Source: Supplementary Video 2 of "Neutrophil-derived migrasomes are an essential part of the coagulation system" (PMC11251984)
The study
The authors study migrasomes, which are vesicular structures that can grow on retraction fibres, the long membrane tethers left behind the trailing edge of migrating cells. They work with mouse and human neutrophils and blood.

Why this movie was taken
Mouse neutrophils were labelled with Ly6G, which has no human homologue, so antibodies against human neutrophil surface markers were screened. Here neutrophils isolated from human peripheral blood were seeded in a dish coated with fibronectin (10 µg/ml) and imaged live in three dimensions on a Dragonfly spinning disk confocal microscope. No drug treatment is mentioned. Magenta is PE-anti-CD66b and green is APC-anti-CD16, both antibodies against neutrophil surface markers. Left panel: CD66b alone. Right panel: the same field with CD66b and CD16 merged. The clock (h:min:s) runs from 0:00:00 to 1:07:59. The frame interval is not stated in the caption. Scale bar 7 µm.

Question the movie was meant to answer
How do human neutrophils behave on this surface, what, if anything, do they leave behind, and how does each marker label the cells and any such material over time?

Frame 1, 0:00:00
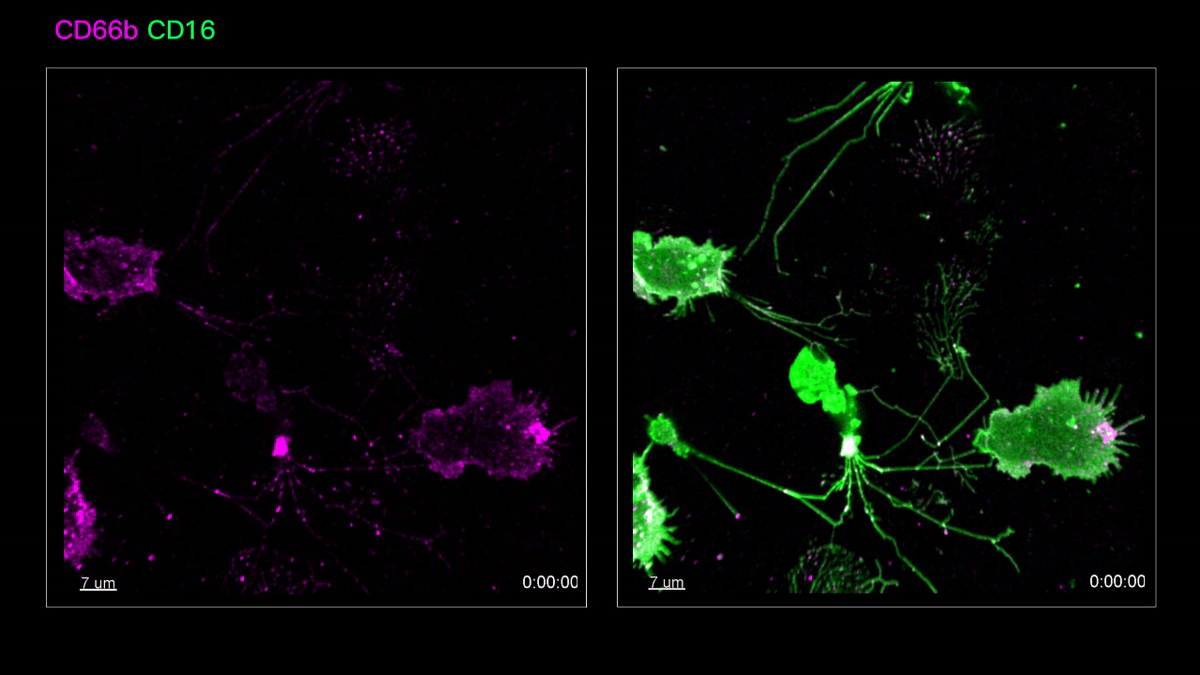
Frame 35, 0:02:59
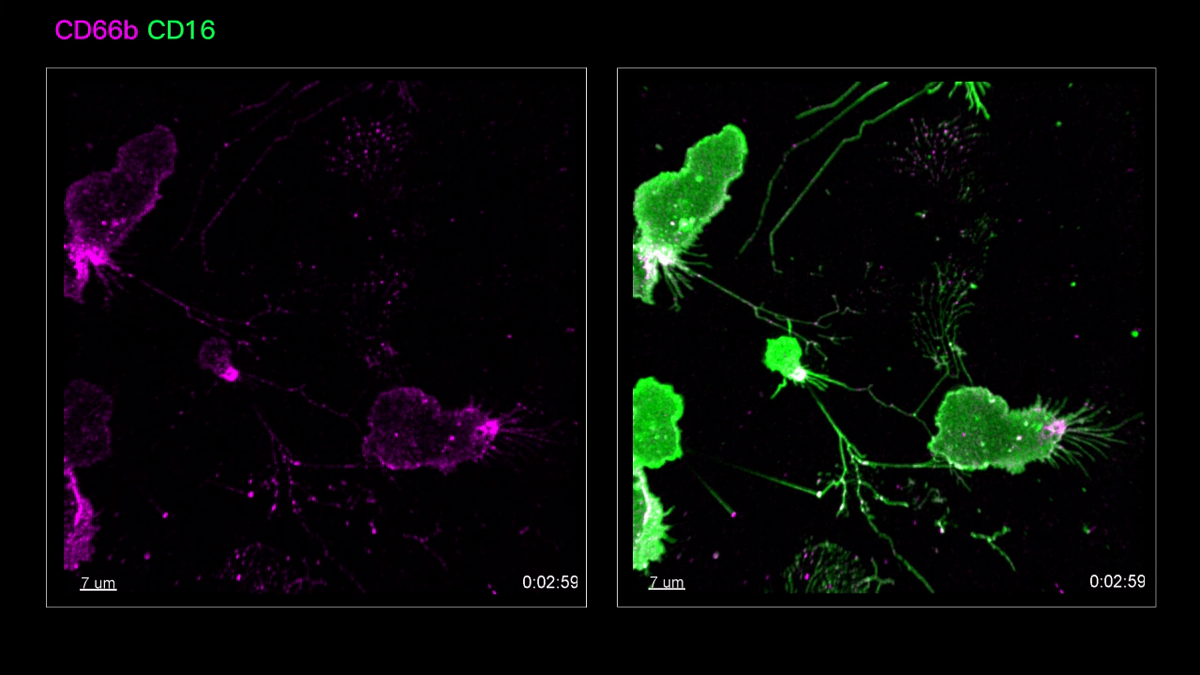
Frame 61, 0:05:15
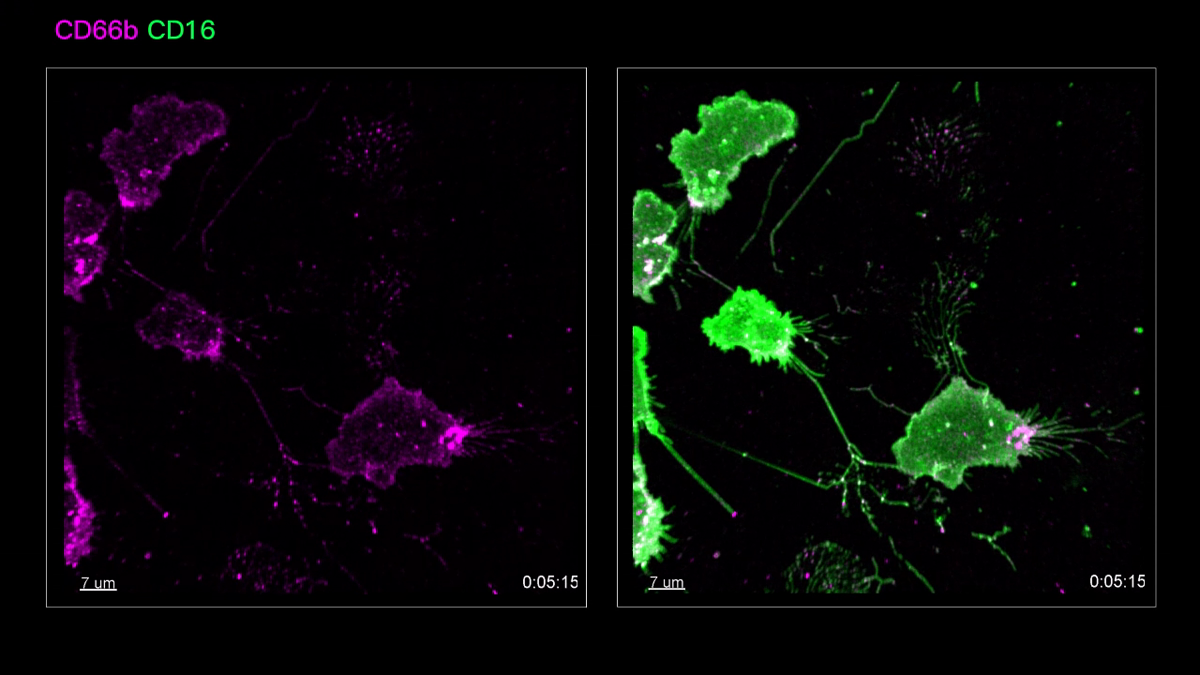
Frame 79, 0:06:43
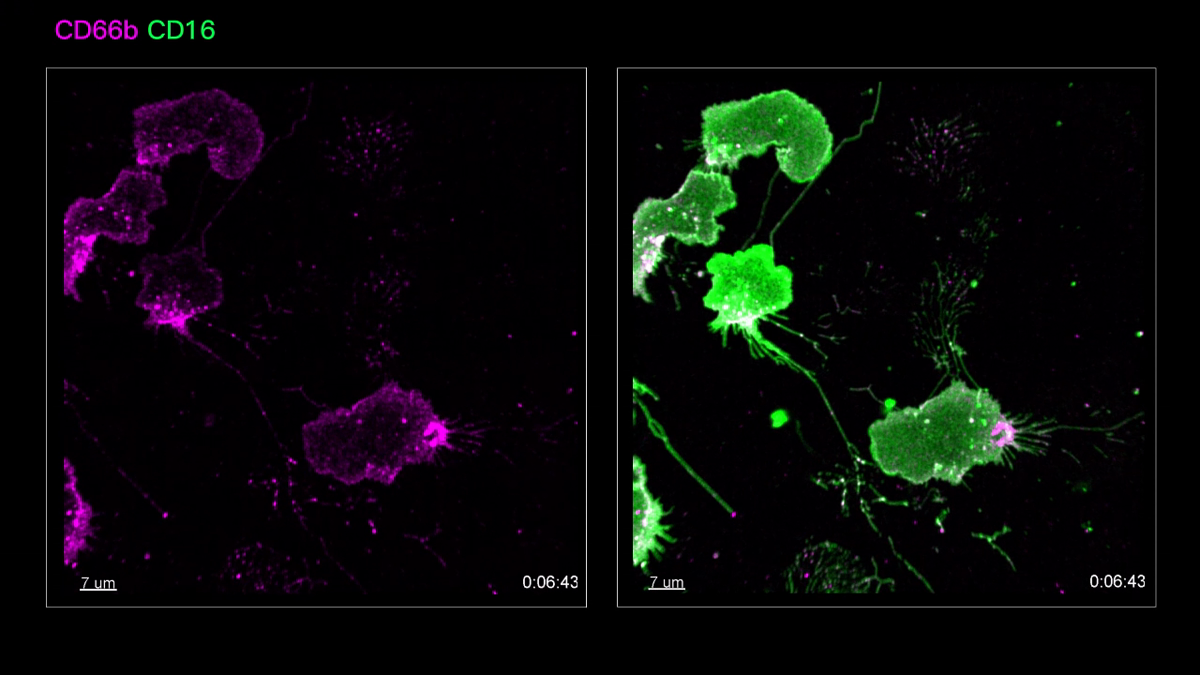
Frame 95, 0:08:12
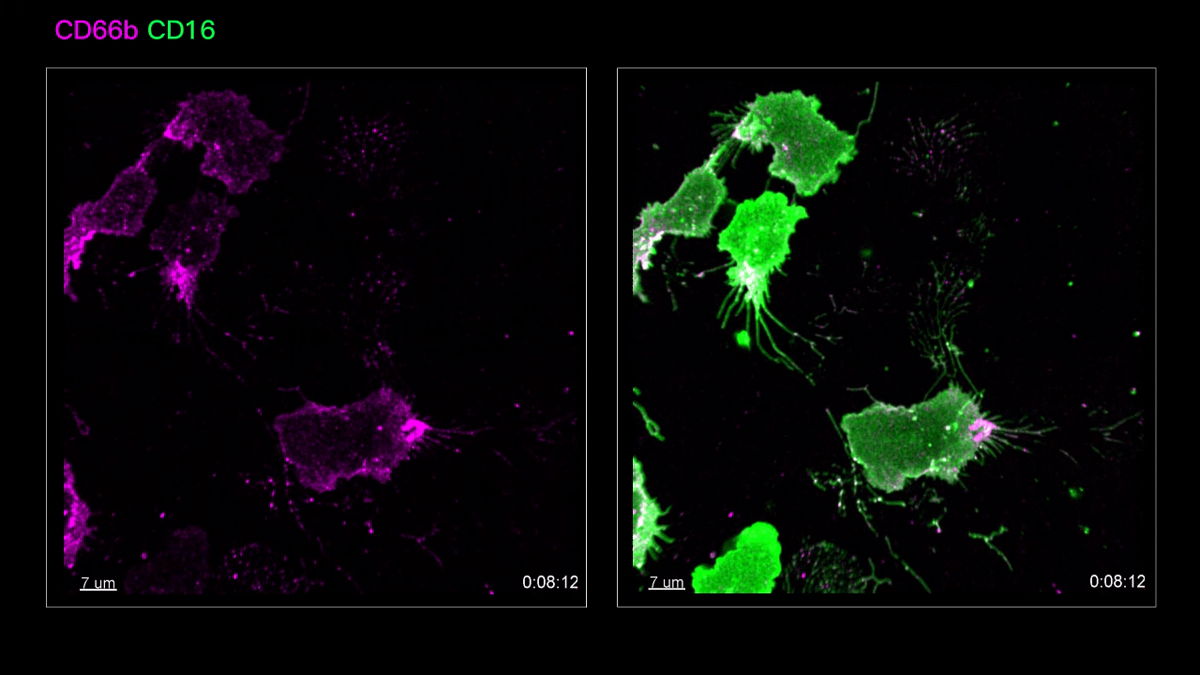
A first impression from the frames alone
A persistent, curled CD66b-dominant cap that is relatively poor in CD16. Frames: this rear cluster remains CD66b-dominant for over 30 minutes, often looks like a ring or C a few µm wide (0:13-0:25), survives stalling and contact, then tightens at the base of CD66b-rich fibres. Other cells' contracted rears are more often bright for both markers, as folded membrane would be. Both proteins are GPI-anchored, so a shared lipid anchor does not explain their separation. Established knowledge: CD66b is also stored in specific granules. Inference: selective membrane domain sorting, antibody-crosslinked capping, internalised CD66b, or local granule delivery at the uropod could produce it. It may load this cell's fibres with CD66b.

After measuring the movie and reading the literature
White blood cell's rear gathers one surface marker
In one crawling human neutrophil a curled patch at the rear stays much richer in one surface marker (CD66b) than in another (CD16) for over half an hour, and three of five other rear points where CD16 could be measured showed a similar imbalance, but the cause, including the labelling antibody itself, is untested.

What could not be tested comes first: there is no membrane dye, no monovalent label, no depth information and no granule marker. The cause of the pattern is therefore open.

What is seen is solid for one cell. A curled, CD66b-bright patch sits at the rear of the right-hand neutrophil from the first frame, travels with it, looks like a ring or C for much of the first 27 minutes and ends at the base of its retraction fibres. Over the first 25 minutes it is 5.3 times brighter than the body in CD66b and 1.26 times in CD16; later, 4.6 and 1.9. The five-fold figure depends on display settings: a hidden black level would reduce it to 2.6-3.3. A sturdier test compares the cap with pixels of equal CD16. The cap carries 3.5 times more CD66b early and 2.5 times later, above the 99th percentile in 52 of 52 time points. Evenly mixed membrane, merely folded, should not do this. CD16 is still not excluded: the ring has 1.5-1.8 times that of neighbouring rear pixels.

Is it peculiar to this cell? I measured 11 other rear points. CD16 was readable at five: three show the imbalance, one does not, and one point missed its rear. Six were saturated and cannot be counted; several points came from a CD66b-ranked list. Only 5 of 261 CD66b-bright detections elsewhere exceed this cap's early value, so it is extreme in degree, but the tendency is shared. The cell's fibres are not specially loaded: 1.63 against 1.65-3.16 in four other regions.

I favour stronger concentration of CD66b than CD16 in a rear membrane domain (about 55%). The labelling antibody may cause or strengthen it (about 40%, overlapping). Internalised label remains possible (20%). Uniform bleaching does not explain a local difference present at the start.

The source paper shows this cell in Fig. 6a but discusses only migrasomes and CD16 fading. Its supplements show gating and antibody lists; its other movie lacks both markers. The nearest opened paper, PMC7806483, reports CD66b-positive, CD16-poor trails from uropods and says CD16 prefers the front; PMC2671458 shows other rear caps. What remains new is a live view of the imbalance on the attached cell. It also hints, without proving, that some of the marker difference on fibres is set before CD16 fades.

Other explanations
1. Antibody-driven capping of CD66b, as cause or contributor: about 40% (overlaps the main reading). For: cells were imaged with conjugated antibodies; anti-CD66 IgG and F(ab')2 activate neutrophils whereas CD66ae Fab has little effect (PMC2628881). Against: CD16 was also antibody-labelled without equal capping, though clone matters. Decisive Fab test not available. The Reporting Summary lists PE anti-human CD66b (BioLegend 392903) and no Fab version of it.

2. Internalised or engulfed CD66b material: about 20%. For: C shape inside the outline at f251-297; projection hides depth. Against: stays at the rear and ends at the fibre base, no steady gain in signal. Acid strip or z-slices not available.

3. Local specific-granule delivery: about 10%. For: CD66b is a granule protein (established knowledge). Against: no steady growth, cap already present at frame 1. No granule marker.

4. Folded or thick membrane alone: about 5-10%. Against: equal-CD16 pixels have far less CD66b. For a contribution: CD16 is 1.5-1.8x in the ring and rises as the rear narrows.

5. Bleaching or display scaling alone: about 10%. Body CD16 falls from 119 to roughly 57-64 while newcomers stay bright, consistent with in-field bleaching; uniform bleaching would not create a local deficit and the cap is there at frame 1. A hidden black level would shrink 5.3 to 2.6-3.3 but not to 1.26. A non-exchanging cap bleached before recording, and PE-to-APC energy transfer, were not tested.

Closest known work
Nearest: PMC7806483 (opened). On fibronectin, neutrophil trails left by elongated uropods carry less CD16 and more PSGL-1 and flotillin-1 than microvesicles; serum trails are gated CD66b+ CD16-; it states that CD16 prefers the leading edge, citing Seveau 2001 (Mol Biol Cell, not opened). Same: CD66b-positive, CD16-poor rear-derived membrane. Differs: detached vesicles by flow cytometry. Left as new: the imbalance seen live on the attached cell, as a moving curled CD66b patch, in one cell clearly.

PMC2671458 (opened): flotillin and PSGL-1 cap early, CD43 later, at human neutrophil uropods; actin-dependent. Differs: mainly fixed, chemoattractant-stimulated cells; no text match for CD66 or CD16.

PMC2628881 (opened): CD66 antibodies activate neutrophils, clustering implicated. Differs: adhesion assay.

PMC11251984 (source, opened): pictures the cap, discusses only migrasomes.

PMC6287011 (opened): CD66b/CD16 search words gave only cell-sorting context. Ten searches found no live CD66b uropod cap.

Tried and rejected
Misregistration and channel leakage (aligned, small leak at most). Repeated frames (removed). Cap fixed to the glass (moves with cell). Growing deposit (no steady gain). Special loading of this cell's fibres: fibre/body CD66b:CD16 is 1.63 here and 1.65, 3.16, 1.87, 1.75 in four other fibre regions, so no special loading; fibre age, bleaching and hand-placed body boxes uncontrolled. Own error corrected: the first 'other cells' set included this cell after f499; excluding it left 261 detections and the same median, 2.5. Failed control: decay in stationary patches as a bleaching standard, because cells crossed the boxes.

